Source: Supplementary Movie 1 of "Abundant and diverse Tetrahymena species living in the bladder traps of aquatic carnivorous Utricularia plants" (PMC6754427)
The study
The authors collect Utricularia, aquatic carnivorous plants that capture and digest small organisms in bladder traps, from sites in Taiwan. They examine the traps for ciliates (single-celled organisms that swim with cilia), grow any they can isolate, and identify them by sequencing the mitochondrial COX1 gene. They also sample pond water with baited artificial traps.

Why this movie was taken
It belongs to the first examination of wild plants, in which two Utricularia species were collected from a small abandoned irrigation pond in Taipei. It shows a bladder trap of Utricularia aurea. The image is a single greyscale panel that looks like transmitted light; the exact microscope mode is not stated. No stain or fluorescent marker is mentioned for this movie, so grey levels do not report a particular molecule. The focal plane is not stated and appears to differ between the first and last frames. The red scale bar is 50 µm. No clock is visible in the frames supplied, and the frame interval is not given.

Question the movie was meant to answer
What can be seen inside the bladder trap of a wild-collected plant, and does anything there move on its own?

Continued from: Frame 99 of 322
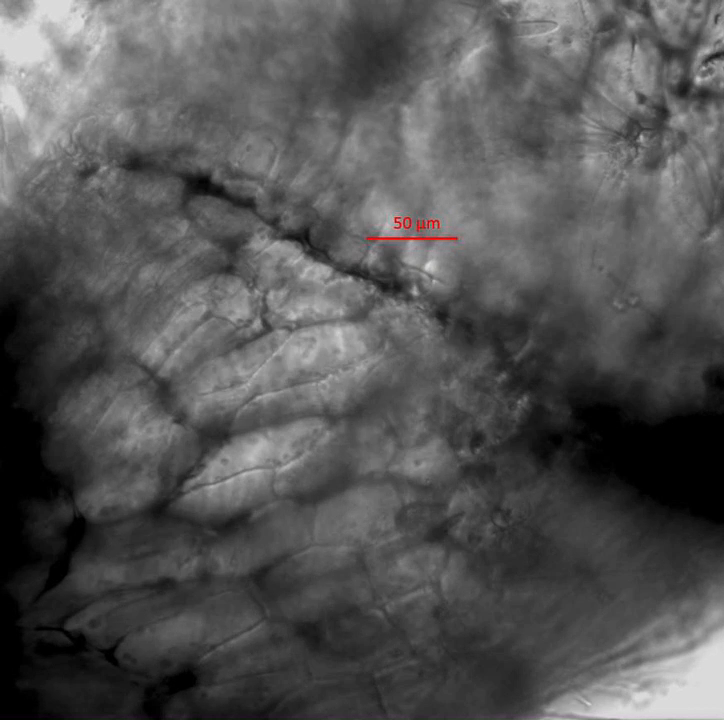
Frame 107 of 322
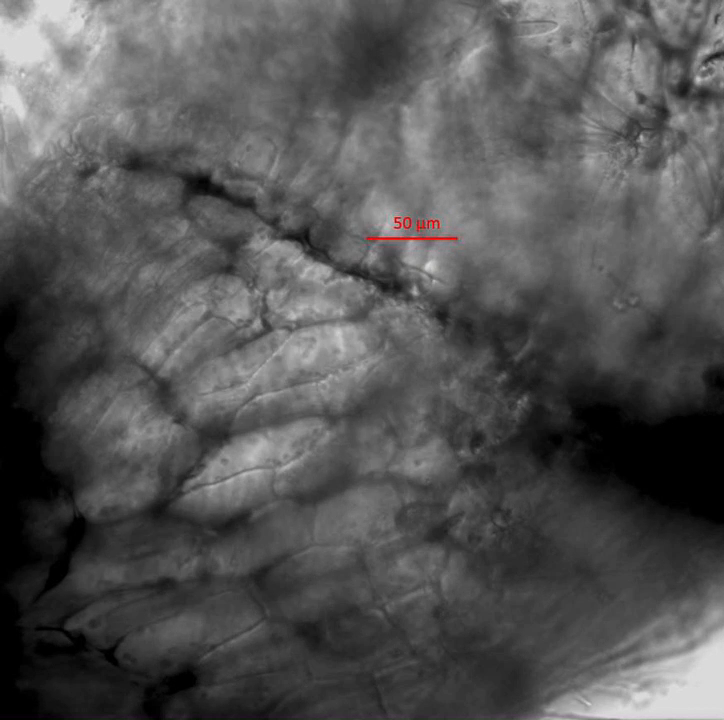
The trap tissue shows no change over these frames because one exposure is repeated, so this view of the second cell layer does not test for streaming, wall movement or swimming.

The candidate inhabitants have to be judged on form and on earlier exposures. The elongated 25 µm outline near the larger fan has kept its place and shape through the preceding focus steps; an active ciliate would probably have shifted, so a gland arm, an empty shell or a lodged, non-motile alga fits better, though a resting cell cannot be excluded. A pair of round bodies, each about 6 µm across, lies in the polygonal tissue; they could be attached algal cells or the paired end cells of a small gland. The patches that changed brightness in the cell above the central one cannot be followed here.

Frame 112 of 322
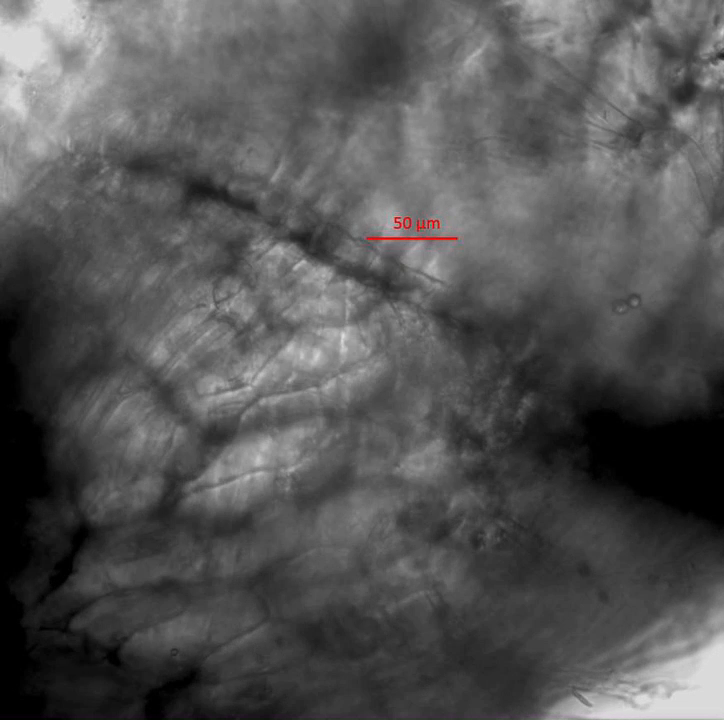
The trap wall stays still while two quick focus steps, one at the start and one at the end, carry the view beyond its first cell layer. The seams and chloroplast-like discs of that layer fade, while the second set of walls remains visible and gains a short side wall that closes off the end of one cell. This further supports stacked cells over cytoplasmic strands.

Over the small rounded cell near the dark boundary, fine arms about 15 µm long now meet at a point and hold their angles. They could belong to a branched trap gland such as a quadrifid, which would place the focus near the inner surface, but attached filaments or overlapping walls could look similar.

The paired 6 µm bodies sharpen into two touching spheres without moving, so they are probably attached cells or a small two-celled gland. The elongated 25 µm outline fades with its layer rather than swimming off. No self-propelled inhabitant is visible.

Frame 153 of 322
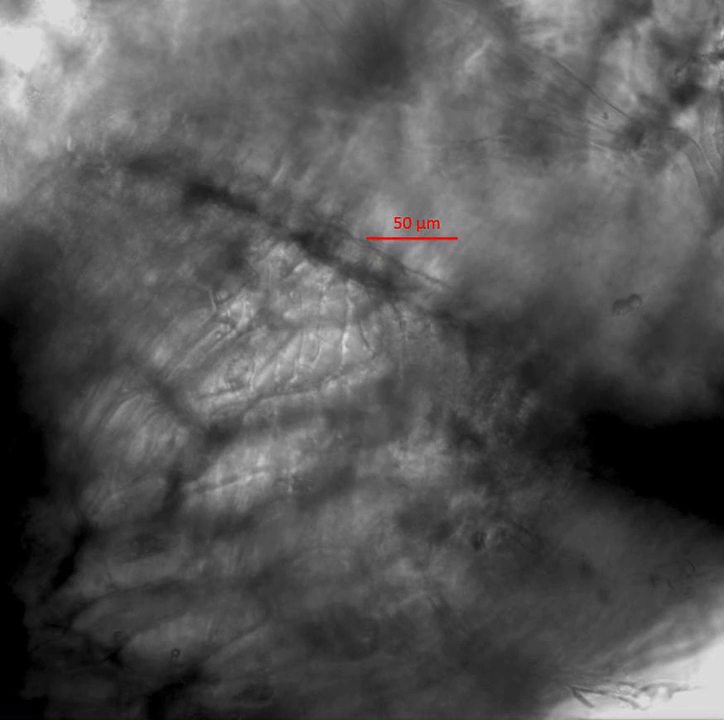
Something is moving behind the trap wall while the plant stays still. Early in the interval the focus is almost steady, and slanting walls, fan lines and marginal hairs hold their places. Yet in the bright cell above the central elongated one, a pale, patchy area slips toward the next wall over successive exposures, a grey shadow roughly 20 µm across follows the same way, and both are gone by midway. Refocusing would have changed the walls too, and Brownian motion is far too weak at this size. A small organism passing through the lumen, probably a protist, is the best explanation; a local current carrying debris is possible. Later, a dark patch gathers and spreads at the edge of the bright tissue nearest the opaque mass, and a grainy patch in the neighbouring cell changes texture. No cilia can be seen.

The likely digestive surface comes into view at the same time, as the focus moves in small steps. A slender looped outline and several roughly parallel, finger-like outlines, about 30-45 µm long and under 10 µm wide, sharpen in place without bending. They fit the arms of quadrifid glands, which in other Utricularia work line the trap, secrete enzymes and absorb nutrients (PMC10778831). Folded walls or lodged filaments could look similar, and no complete four-armed gland can be counted.

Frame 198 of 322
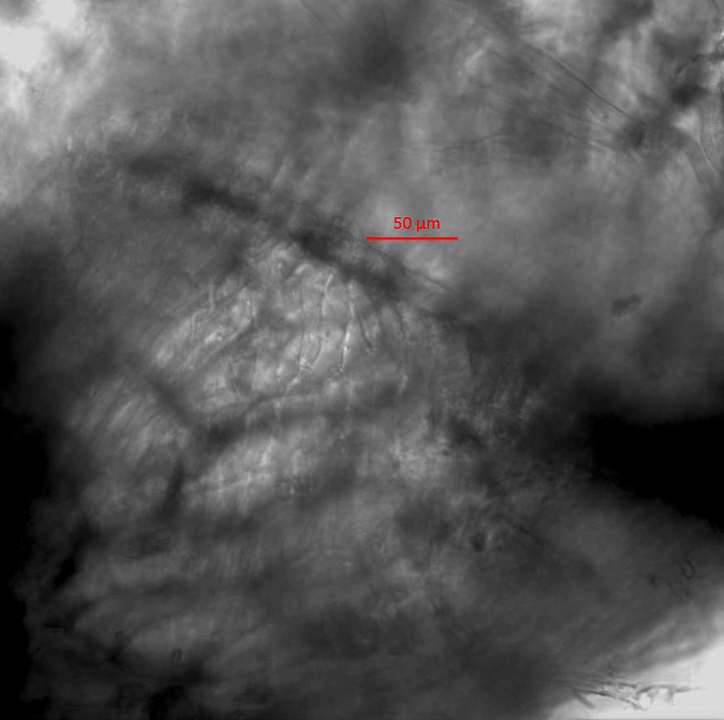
Bodies go on moving behind the trap wall, now in at least two places at once. At the edge of the bright tissue nearest the opaque mass, a bright curved margin over a dark band appears and slides about 15 µm in one direction over successive exposures, lengthening as it goes, while the walls and finger-like outlines beside it keep their places. A bright rim beside a dark band is what the refractile edge of a rounded cell would give. In the neighbouring cell, a dark, grainy patch roughly 15-20 µm across changes texture and outline while staying in nearly the same spot, as an organism turning or browsing in place might. Focus drifts only slightly in a few steps, so it cannot account for these local changes. Several protists are the best guess; small animals or debris stirred by a current are less likely but possible.

One long slanting wall fades within the first third of the interval although neighbouring structures keep their sharpness, so a body passing near it, altering the light that reaches it, is a better explanation than focus. The finger-like outlines sharpen gradually, some ending in a closed, rounded tip or a hook. Closed tips suit gland arms better than folded walls, which should run on into neighbouring cells, though no complete quadrifid can be traced.

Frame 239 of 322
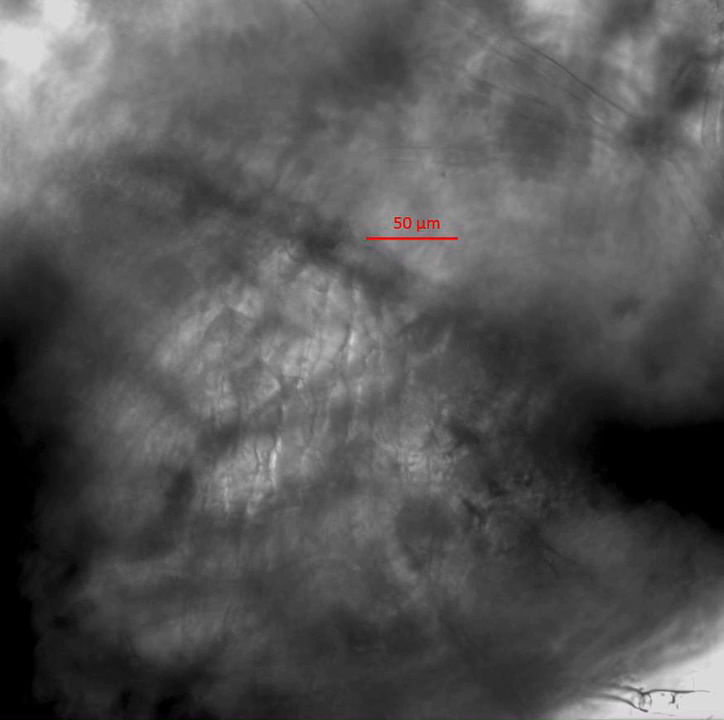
The movement behind the trap's gland-like lining continues as the focus passes deeper into what is probably the lumen. Early in the interval the finger-like outlines and walls hold still at steady focus, while the grainy patch in the bright tissue and the dark patch at its edge keep changing shape. Several focus steps midway then blur many of the fingers, and a second group about 40 µm long sharpens in the bright tissue below and keeps its place, which fits fixed gland arms at several depths, although folded walls are still possible. Changes during those steps cannot be assigned.

Once the focus steadies again near the end, grey patches roughly 15-30 µm across change in and beside the bright tissue while the new fingers stay sharp and fixed. At the close, a grey body with a pale edge lies beside the bright tissue on the side of the opaque mass, and an angular patch becomes distinct among the fingers, though a small focus change comes with them. Several small organisms behind or among the glands are the best explanation. No cilia or complete path can be followed, so what they are remains unproven.

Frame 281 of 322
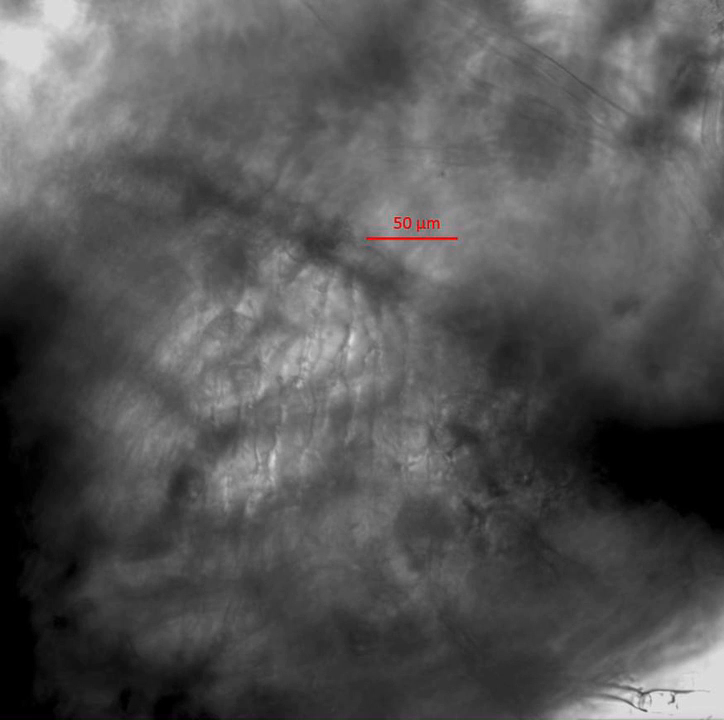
The bodies behind the trap's gland-like lining keep shifting while the plant stays still, now with the focus steady for almost the whole interval. The finger-like outlines keep their place and sharpness, so refocusing is a poor explanation. The angular, overlapping shapes among the fingers lose their edges and give way to grainy tissue. A dark body about 25-30 µm across lies beside the bright tissue, rounds up, then shifts roughly 40 µm toward the opaque mass. Midway through, another of about 25 µm appears near the dark boundary and stays close to it, while one at the opposite side of the bright tissue alternates between rounded and narrow.

Brownian motion is far too weak to shift bodies this large so visibly. Their different behaviours argue against one shared current, so several living protists, probably ciliates, are the best guess. Local currents and small animals remain possible, as neither cilia nor complete paths are visible. A larger round shadow near the granular material never moves, and may be fixed tissue or lodged matter.

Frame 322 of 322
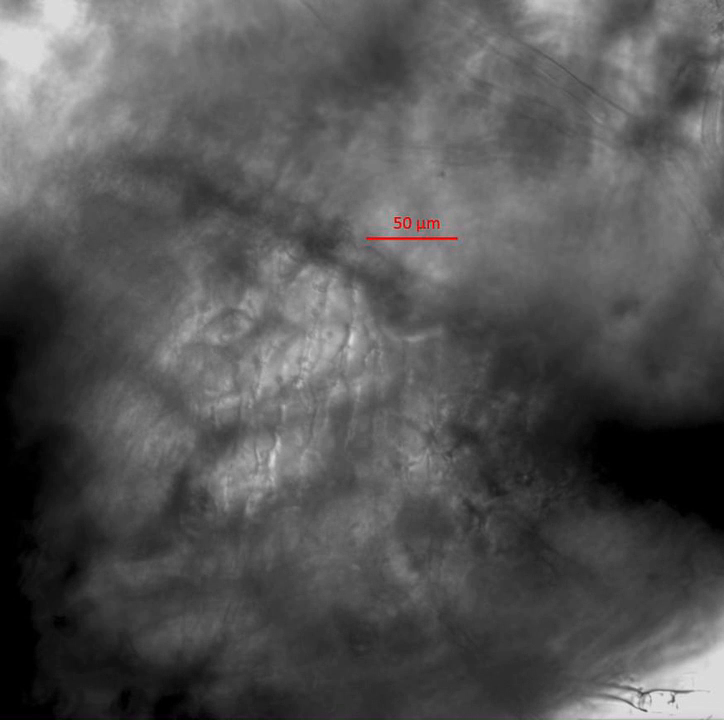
The bodies behind the trap's gland-like lining keep moving through the end of the movie, strengthening the case for living inhabitants. The finger-like outlines and the large round shadow stay put, so neither plant movement nor refocusing explains these changes. A dark body beside the opaque mass draws out toward the bright tissue and is gone from its old place by midway; a dark body then lies against the glands near the dark boundary, about 40-50 µm away, and is probably the same one come back. A bright curved edge about 30 µm long appears beneath it, bends, dims and brightens again, as the refractive margin of a turning or flexible cell would. Another body, at the opposite edge of the bright tissue, rounds up to about 25 µm, edges toward the glands and fades. An eye-shaped outline of about 20-25 µm among the fingers also becomes distinct.

Separate, differently timed changes, and a body that probably reverses its course, suit several protists, probably ciliates, better than one current. In other Utricularia work, ciliates live in traps in great numbers, up to about 50,000 per millilitre, and graze on bacteria (PMC6297986). Here no cilia or feeding are visible, so identity and long-term survival remain unproven.

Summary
A Utricularia bladder pumps out water, fires to suck in prey, then digests it with glands lining the lumen. Here the trap never visibly fired. Times are frame numbers because the interval is unknown, and the file repeats each of about 50 exposures for several frames, so stillness can be judged only between exposures. In frames 1-77, wall cells carrying chloroplast-like discs kept their places around black, probably gas-filled channels as the focus stepped through them, with no visible streaming. In frames 82-112, offset cell boundaries exchanged sharpness, revealing stacked cells; a weak local flicker at frame 93 was the first hint of movement. From frame 118, with the focus nearly steady, pale and dark patches moved behind the wall while the plant stayed still. From about frame 131 to 239, fixed, finger-like outlines 30-45 µm long came into view, probably arms of digestive glands, though no complete four-armed gland could be traced. Through frame 322, several bodies, most about 20-30 µm across, shifted, changed outline or disappeared. They are probably living protists in the lumen, where ciliates are known to thrive in other Utricularia (PMC6297986).

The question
The movie answers yes, with limits. It shows plant wall cells, gland-like outlines, lodged granular material and bodies about 20-30 µm across. Frames 1-112 give no secure evidence of self-movement, because changing focus or repeated exposures explain most of what is seen. Movement is clear from frame 118: a shadow crosses a bright cell in frames 112-131, a bright-rimmed margin slides about 15 µm in frames 159-191, and a dark body moves about 40 µm toward the opaque mass in frames 256-275 and probably returns by frame 305, all beside stationary plant structures. Different timings and the probable reversal favour self-propulsion over one current. Living protists, probably ciliates, fit best. No cilia, complete swimming path or feeding is visible, so identity is unproven.

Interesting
First, the moving bodies appear close to the gland-like arms. They may graze on microbes fed by gland secretions, or simply be visible only where tissue is bright. Low confidence; three-dimensional tracking of labelled cells, plus fluorescent bacteria as food, would test this.

Second, the wall cells contain many chloroplast-like discs, shown in frames 1 and 51, and trap walls are known to be rich in chlorophyll (PMC4717191). Photosynthesis could support pumping or oxygenate the lumen for its inhabitants. I am fairly sure they are chloroplasts, but not of their role. Chlorophyll fluorescence would test identity; oxygen microsensors and pumping rates in light and dark would test function.

Third, fine lines radiate from a granular centre, about 40 µm long in frame 82 and some over 80 µm by frame 112, and they kept their places between later exposures at steady focus. They could be trap bristles, attached filaments or prey remains. Low confidence; electron microscopy, with cellulose and chitin stains, would help separate these.

